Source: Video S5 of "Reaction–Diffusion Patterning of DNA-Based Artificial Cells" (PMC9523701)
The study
No living cells are filmed. The authors make membraneless artificial cells: roughly spherical, porous condensates, 10–40 µm across, self-assembled from cholesterol-tagged four-way DNA junctions. Every condensate carries "base" strands throughout as binding sites. Freely diffusing "patterning" strands of different lengths are added in excess and compete for these sites through overlapping binding domains.

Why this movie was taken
It is the large field of view for the test with three patterning strands added together: p1 (16 nt, Alexa 594, red), p6 (30 nt, no dye, so dark) and p8 (40 nt, Alexa 488, green). The condensates themselves are not otherwise stained. No stop strand is listed for this movie. Confocal fluorescence, single panel, red and green merged; 128 frames, printed clock from 5 min 13 s to 1 h 25 min 12 s, on average about 38 s apart. The clock probably counts from exposure to the strands, whose first minutes are not recorded. Scale bar 20 µm.

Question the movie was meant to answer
Where in the condensates is each labelled strand found, and does its distribution change over time and differ between condensates?

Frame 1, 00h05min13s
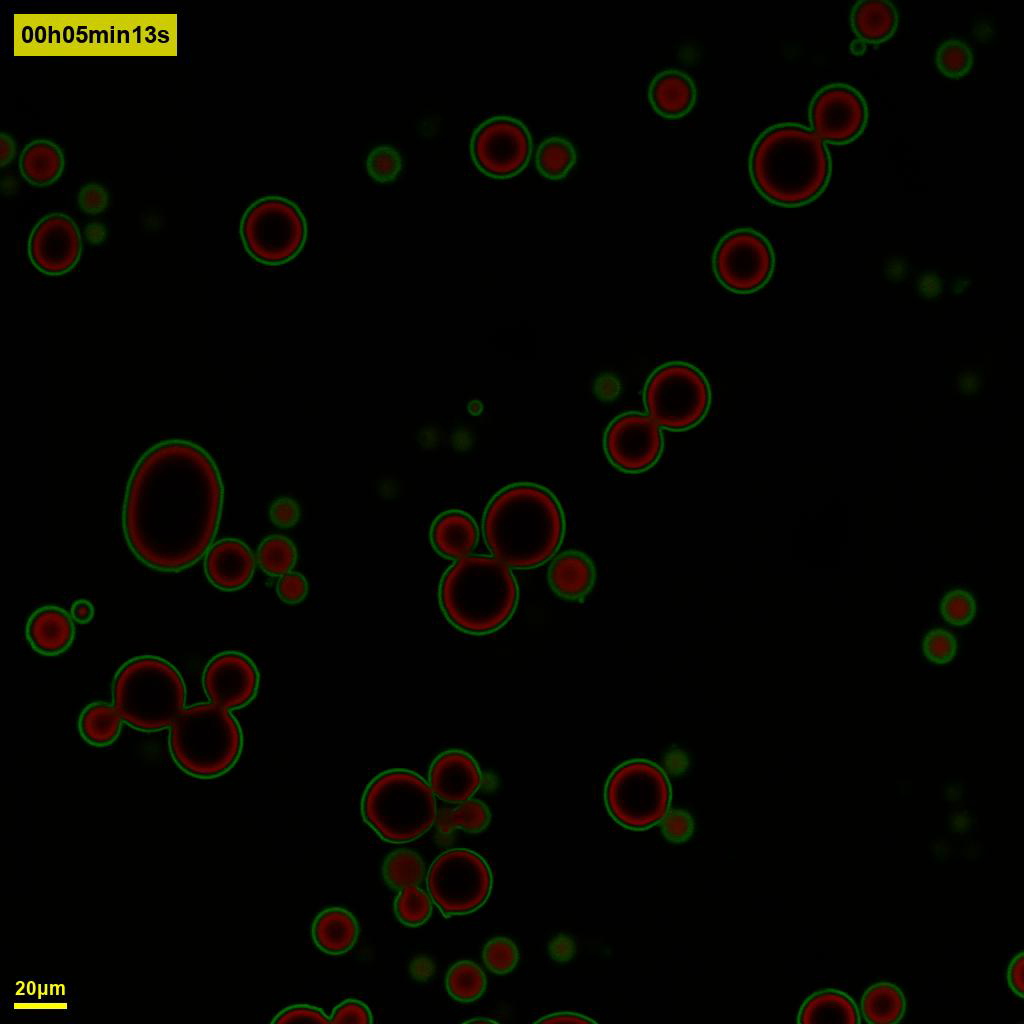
These condensates are porous DNA networks whose base strands act as fixed binding sites throughout their volume. Patterning strands diffuse in from the solution and are captured by those sites. A short strand should move through the mesh faster, while a longer one pairs over more bases and can probably evict a shorter one by strand displacement. The experiment asks whether this contest between mobility and affinity sorts p1, dark p6 and p8 into concentric regions, and how long such a pattern lasts.

By 5 min the sorting is already under way. p8 occupies a thin outer shell, and p1 forms a band further in, fading toward the interior. The narrow dark gap between them is where p6 probably sits, having displaced p1 but not yet been displaced by p8; being undyed, p6 is only inferred. In large condensates the core lacks p1, so its base sites are probably still unoccupied, whereas p1 has reached the centre of many small ones, as expected for a shorter diffusion path. Faint small bodies with diffuse p8 are probably cut near their caps or out of focus. Where condensates have joined, p8 follows the shared outer contour and p1 continues through the necks, suggesting that the joined networks share one interior and fill from their common outer surface.

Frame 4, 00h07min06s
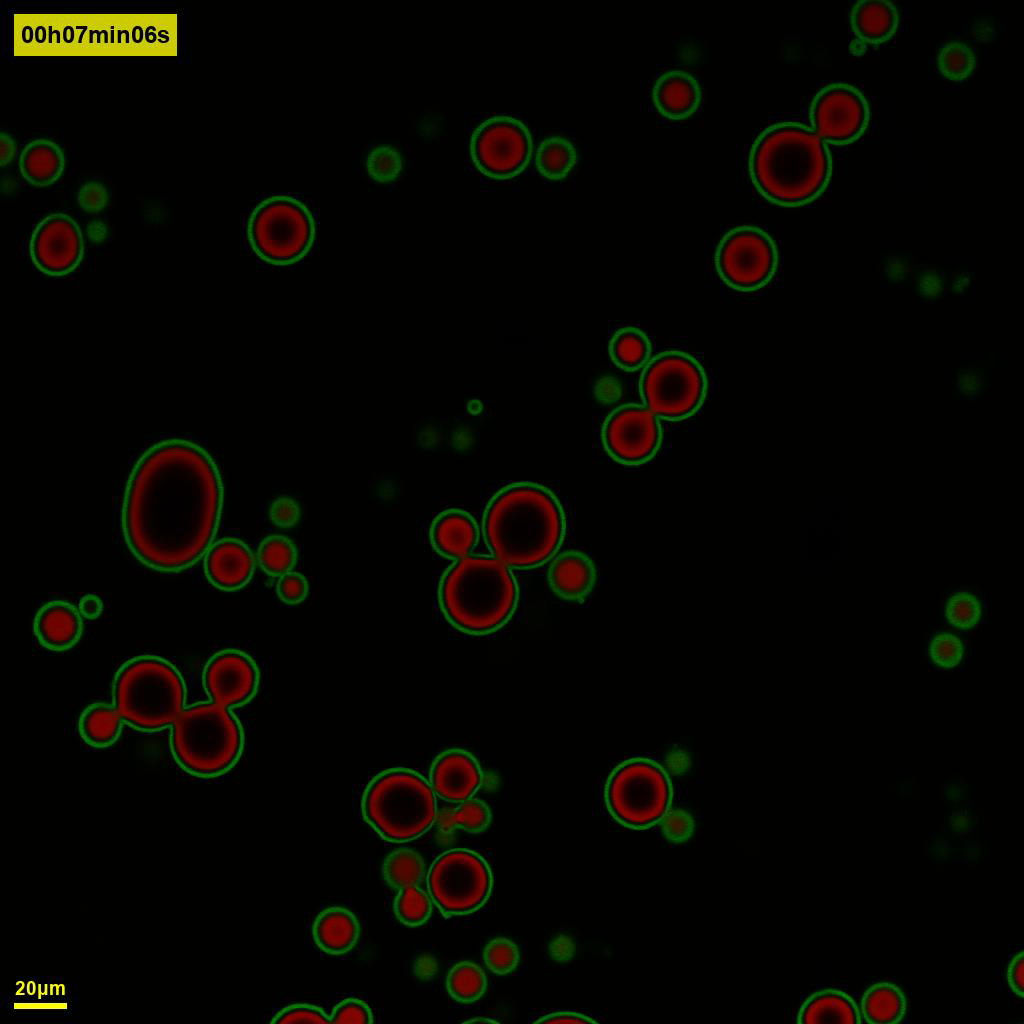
The sorting is now moving inward as successive fronts. p8 takes over more of the outer sites, so its shell is thicker and brighter, while p1 retreats from the edge and advances toward the core. The dark gap between them has widened, which fits p6 displacing p1 from outside faster than p8 displaces p6. p1 released there can probably be recaptured at empty sites deeper in, which would help explain why its band broadens and brightens inward. The largest condensates still have unfilled cores.

Size sets how far this has gone: the small condensate beside a larger one on the left has lost its central p1 and is now a p8 ring around a dark interior, probably p6-filled. p1 also fades in the small pair at the far right, although a focus shift could contribute there.

The condensate now beside a joined pair arrived already patterned, so it probably drifted or settled into the plane rather than forming there.

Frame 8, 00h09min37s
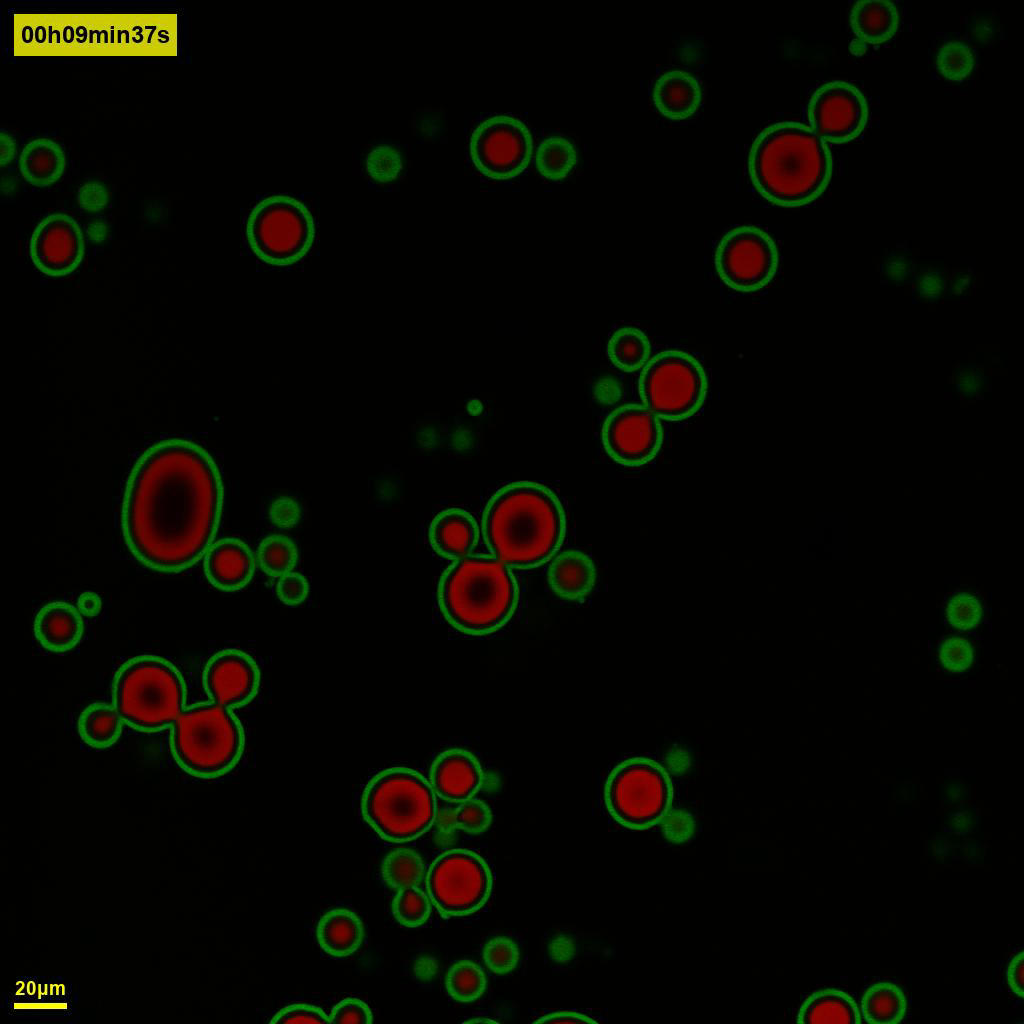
The condensates are now splitting by size into two phases: large ones are still loading p1, while small ones are being cleared of it. p1 closes over the cores of medium-sized condensates first, then of somewhat larger ones, while the biggest still keep dim centres and the giant oval a dark one. This inward filling supports the idea that those cores held vacant base sites.

Once a core is filled, displaced p1 has few free sites left and probably escapes outward. In small condensates p1 shrinks to a dim central spot or disappears, including in the far-right pair, which favours displacement over a focus shift there. p1 also dims in the necks, where the p6 front probably arrives early because the surface is close.

p8 keeps thickening its shell. In the tiniest rings its inner hole narrows or nearly closes, suggesting that p8 is now evicting p6 and that the dark zone is itself transient.

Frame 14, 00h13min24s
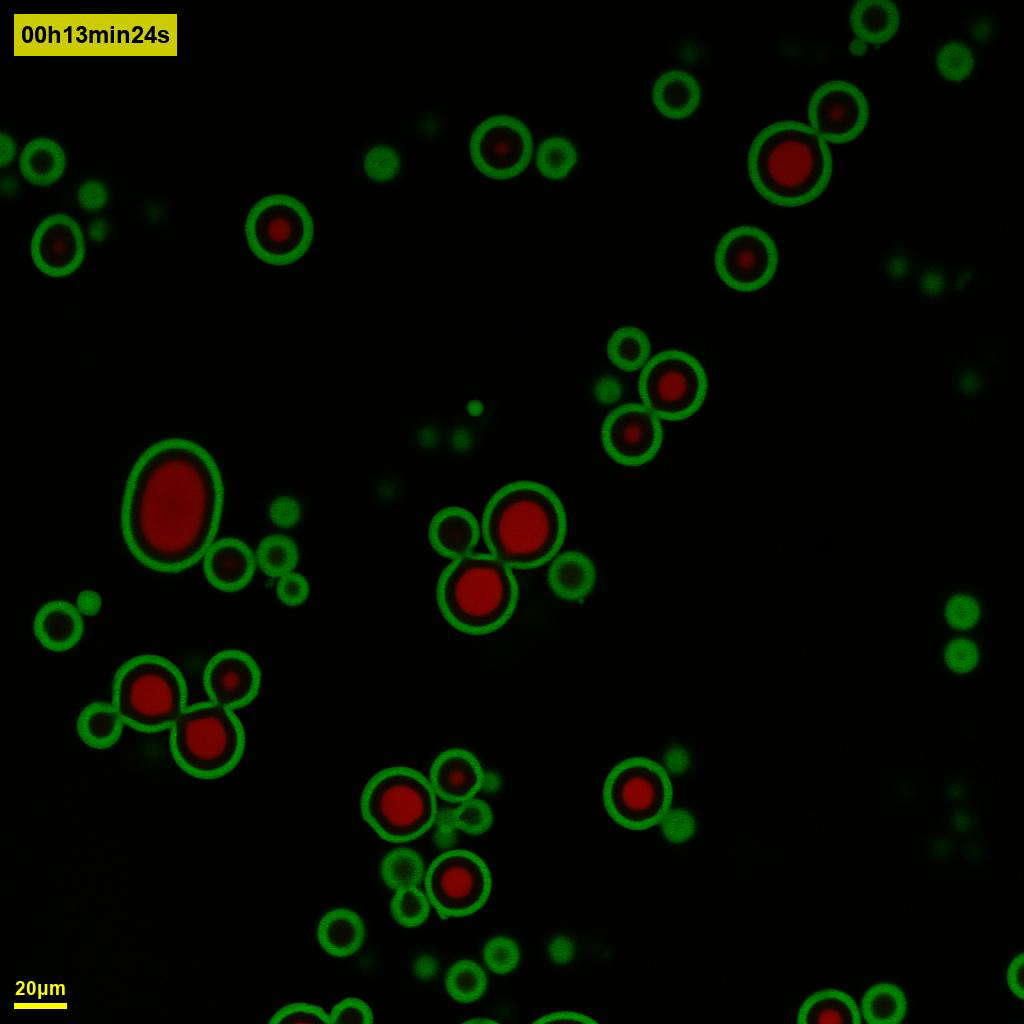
The condensates have largely switched from loading p1 to losing it. p1 closes over the remaining cores in order of size, with the giant oval last and now nearly uniform, so vacant base sites have probably almost run out. With nowhere deeper to be recaptured, p1 is swept into a shrinking central disc. In the larger condensates the disc stays bright and sharp-edged as it contracts, which suggests that p6 displaces p1 quickly once it arrives, so p6 supply through the mesh probably sets the pace. In medium condensates only a small, often dim spot remains, and most small ones have lost p1 altogether.

p1 retreats from the necks into separate lobes, each now clearing at a rate set by its own size, while p8 still wraps the shared contour.

p8 advances more slowly than p1 retreats, so the inferred p6 zone widens in larger condensates. The tiniest ones, including the far-right pair, are now p8 almost throughout, supporting p8 as the eventual winner.

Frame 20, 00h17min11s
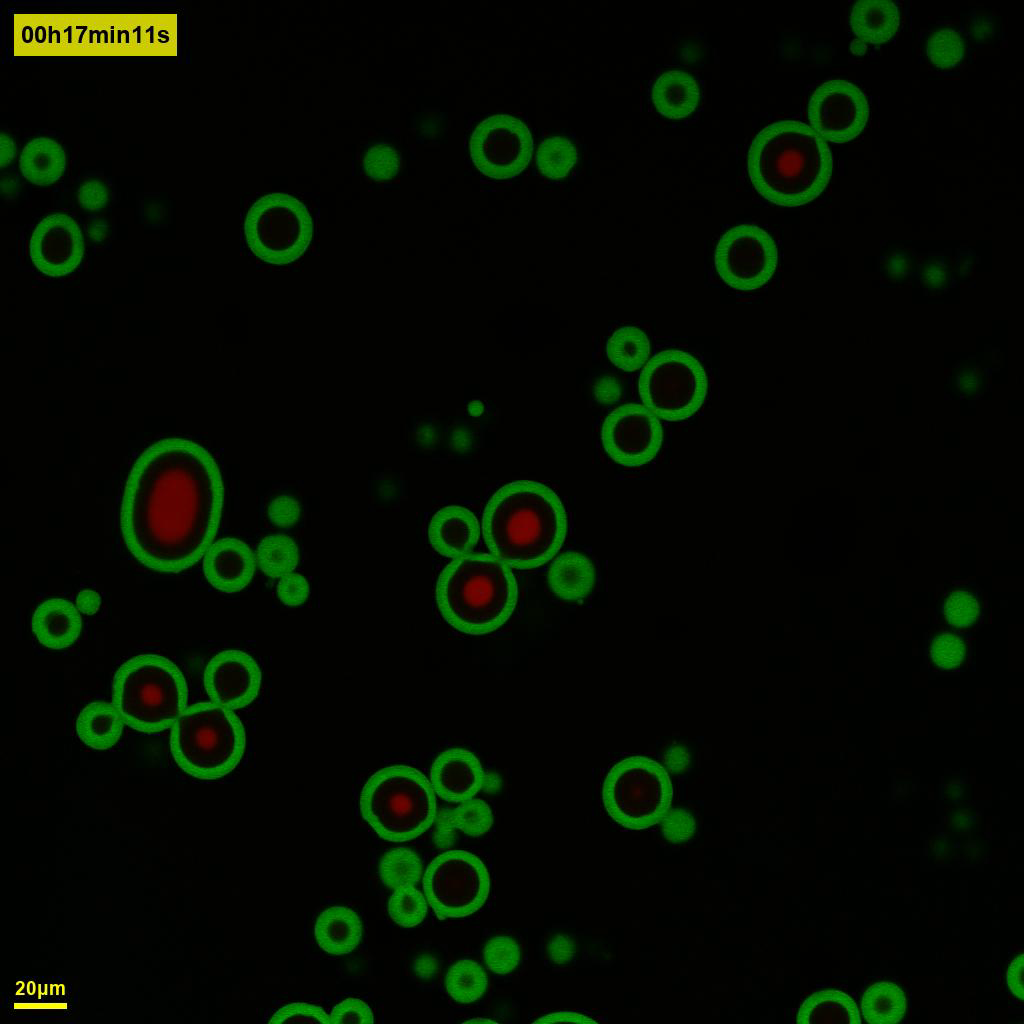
The condensates are now being cleared of p1 by a front closing in from all sides. Within four minutes, p1 has gone or nearly gone from the medium-sized condensates, remains as a central disc in the larger ones and still holds much of the giant oval. p1's edge has moved in by roughly 3–4 µm in both large spheres and the oval, whose p1 core keeps the outline's elongated shape. Depth from the surface therefore largely sets when p1 is lost, as expected if p6 must diffuse inward and convert sites layer by layer. The discs dim mainly in their last stages, probably as the front, which has some width, converges on itself.

Joined lobes clear independently: the smaller third lobe of the lower-left chain lost its p1 spot early, while its two larger neighbours retain theirs.

p8 shells thicken only modestly, leaving broad, presumably p6-filled interiors. In small condensates the dark hole narrows or closes, so p8 is probably evicting p6 there too.

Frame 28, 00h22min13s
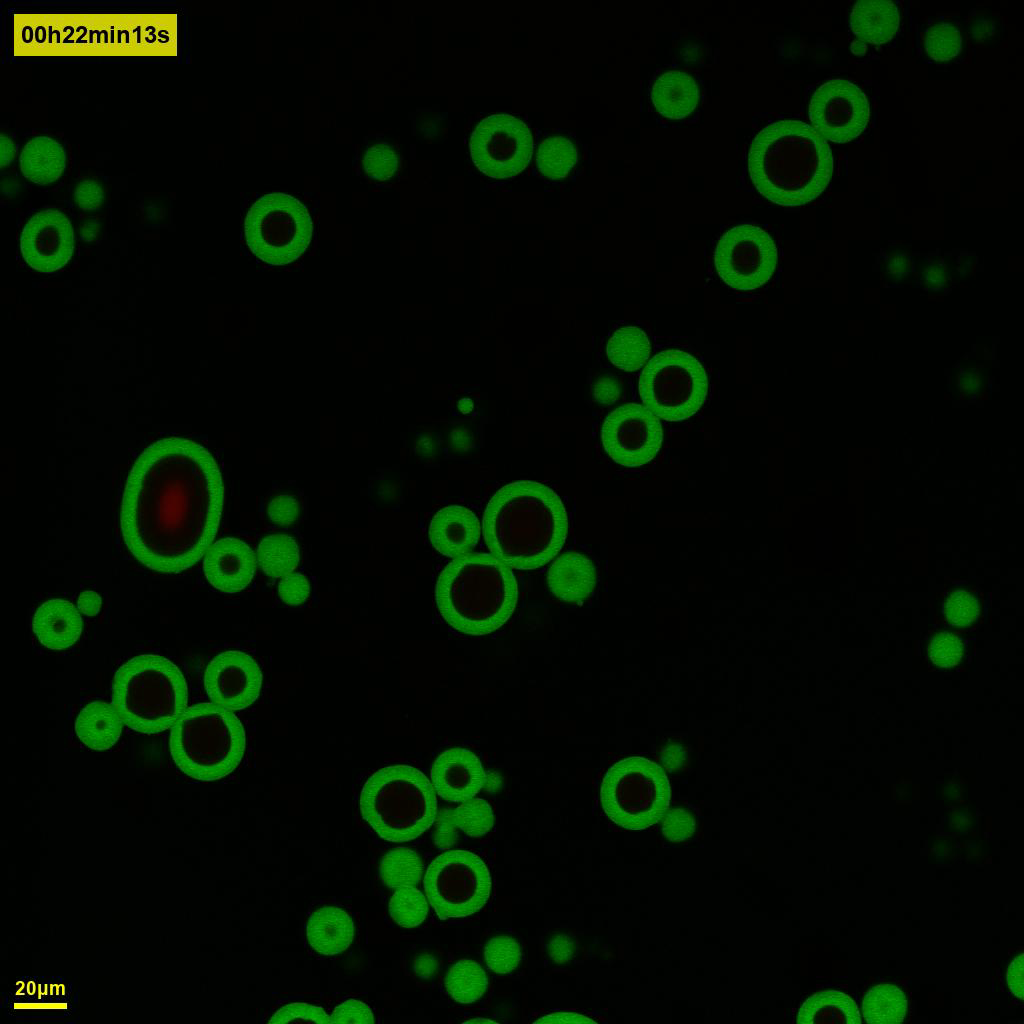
The condensates have almost finished expelling p1. It disappears first from the joined lobes about 30 µm across, then from most larger spheres, leaving at most a trace in the upper sphere of the central cluster. The giant oval alone retains a clear p1 core, dim, elongated and about 10 by 17 µm. This size-ordered shrinkage argues against photobleaching as the main cause. Size is not everything: the large upper-right sphere clears roughly two minutes before that similarly wide central one. Neighbours may shield the central sphere or compete for p6, or the section may not show their true diameters.

The contest now shifts to p8 against the presumed p6. p8 moves in by about 1.5 µm in medium condensates and only slightly less, 1.1–1.4 µm, in the largest, while several small ones become p8 throughout. While the core is still wide, p8 therefore advances at nearly the same pace whatever the size of the body. Small spheres finish first mainly because their centre is nearer, and probably also because few sites remain per area of front as it converges. The closing dark holes support p6 being a transient occupant there too.

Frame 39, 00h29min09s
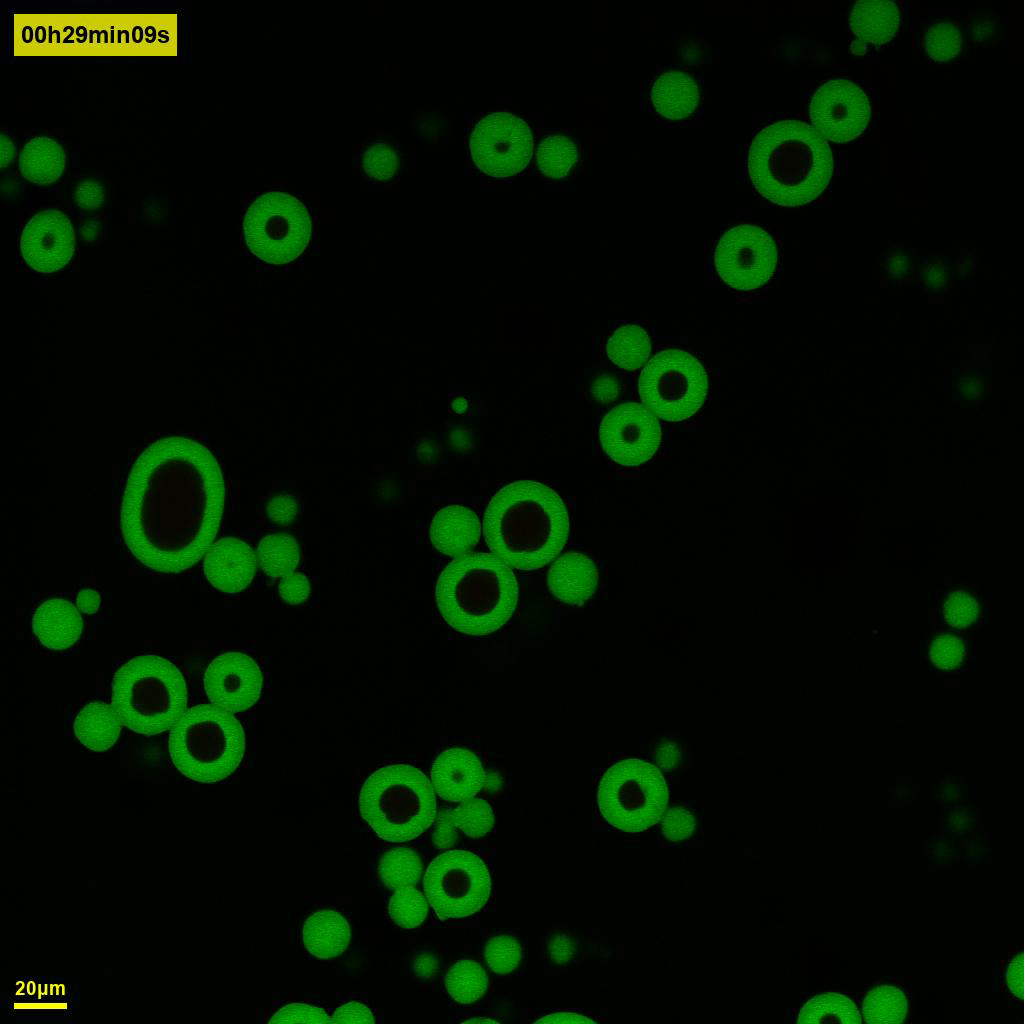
The condensates have now lost their last visible p1, leaving p8 and, presumably, undyed p6 to contest the sites. The giant oval's p1 core dims in place and is gone by about 27 min, the expected last holdout because its centre lies farthest from the surface.

p8 meanwhile pushes inward everywhere as a fairly sharp front. It gains about 2 µm in the largest spheres and in the oval, 2–3 µm in medium spheres, and about 4 µm in those near 20 µm across. The small sphere in the central cluster fills completely, and the one beside the oval retains only a central speck. The speed-up near closure fits a front converging on a shrinking core, with p8 quickly evicting p6 once it arrives. In the largest spheres p8 keeps up nearly 0.3 µm per minute, no slower than before although each strand must now cross a thicker converted shell.

The p8 shell thickens with little brightening, so its sites are probably near saturation. The dark cores earlier held p1, so they are accessible; p6 occupancy remains the likeliest reading.

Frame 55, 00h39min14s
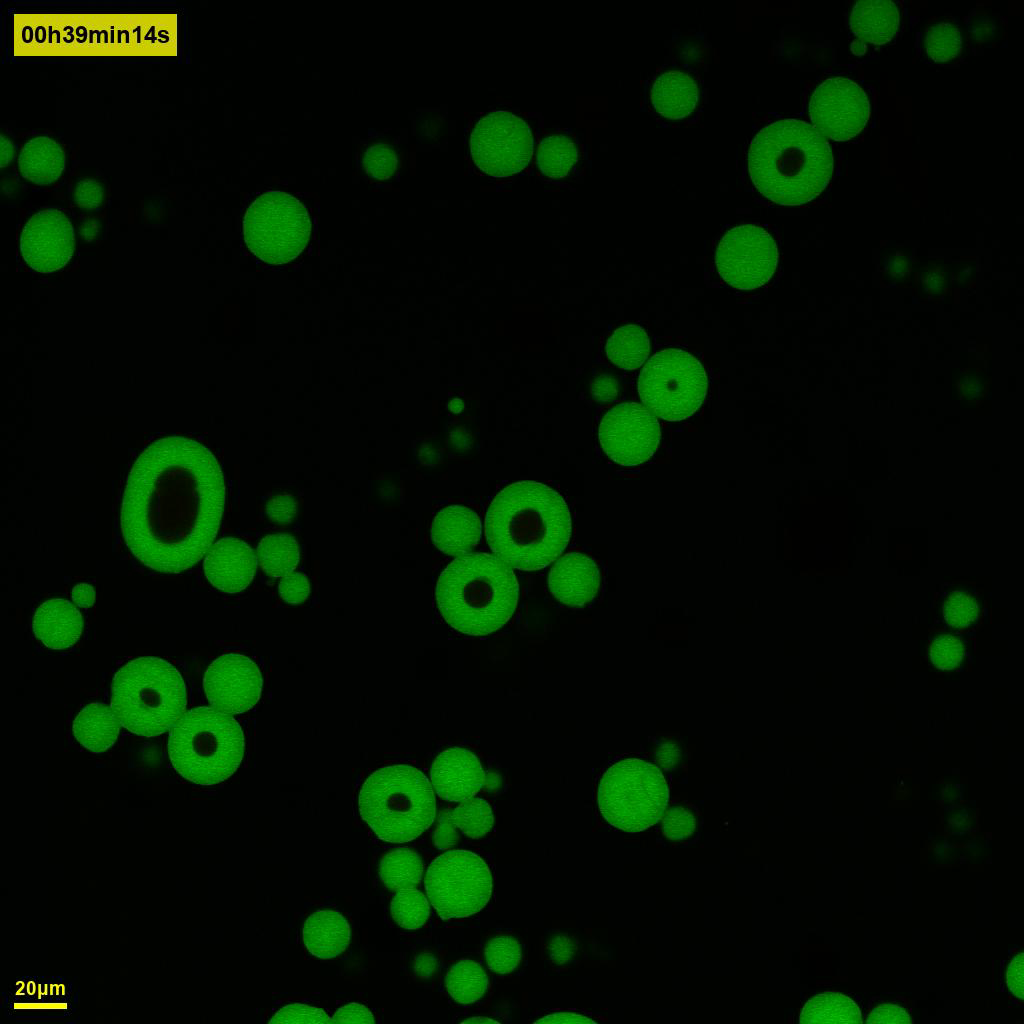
The condensates are now losing their concentric pattern as p8 completes its takeover, from smaller to larger bodies. By about 34 min the spheres 23–25 µm across are filled or hold only a central speck. Most near 27 µm close between about 36 and 39 min, though one in the upper trio still keeps a small dark spot. Lone spheres of that same width are already full, so its touching neighbours probably slow its supply, unless the section misses its true width.

In the 27 µm spheres p8 converts the last 4–6 µm of radius, while it advances about 3 µm in the largest spheres and 2–3 µm in the giant oval. This again fits a front speeding up as its remaining core shrinks. The core of the large dented condensate in the lower cluster becomes ragged: at about 35 min p8 cuts a small dark piece off its edge. A fine line running in from the dent in its outline later marks that place, so p8 probably entered along a seam, perhaps an old boundary between two fused bodies.

The filled bodies look uniform apart from such lines, so their dark cores were not lasting voids or sites closed to p8. This strengthens the idea that p6 held those sites only temporarily. No p1 returns.

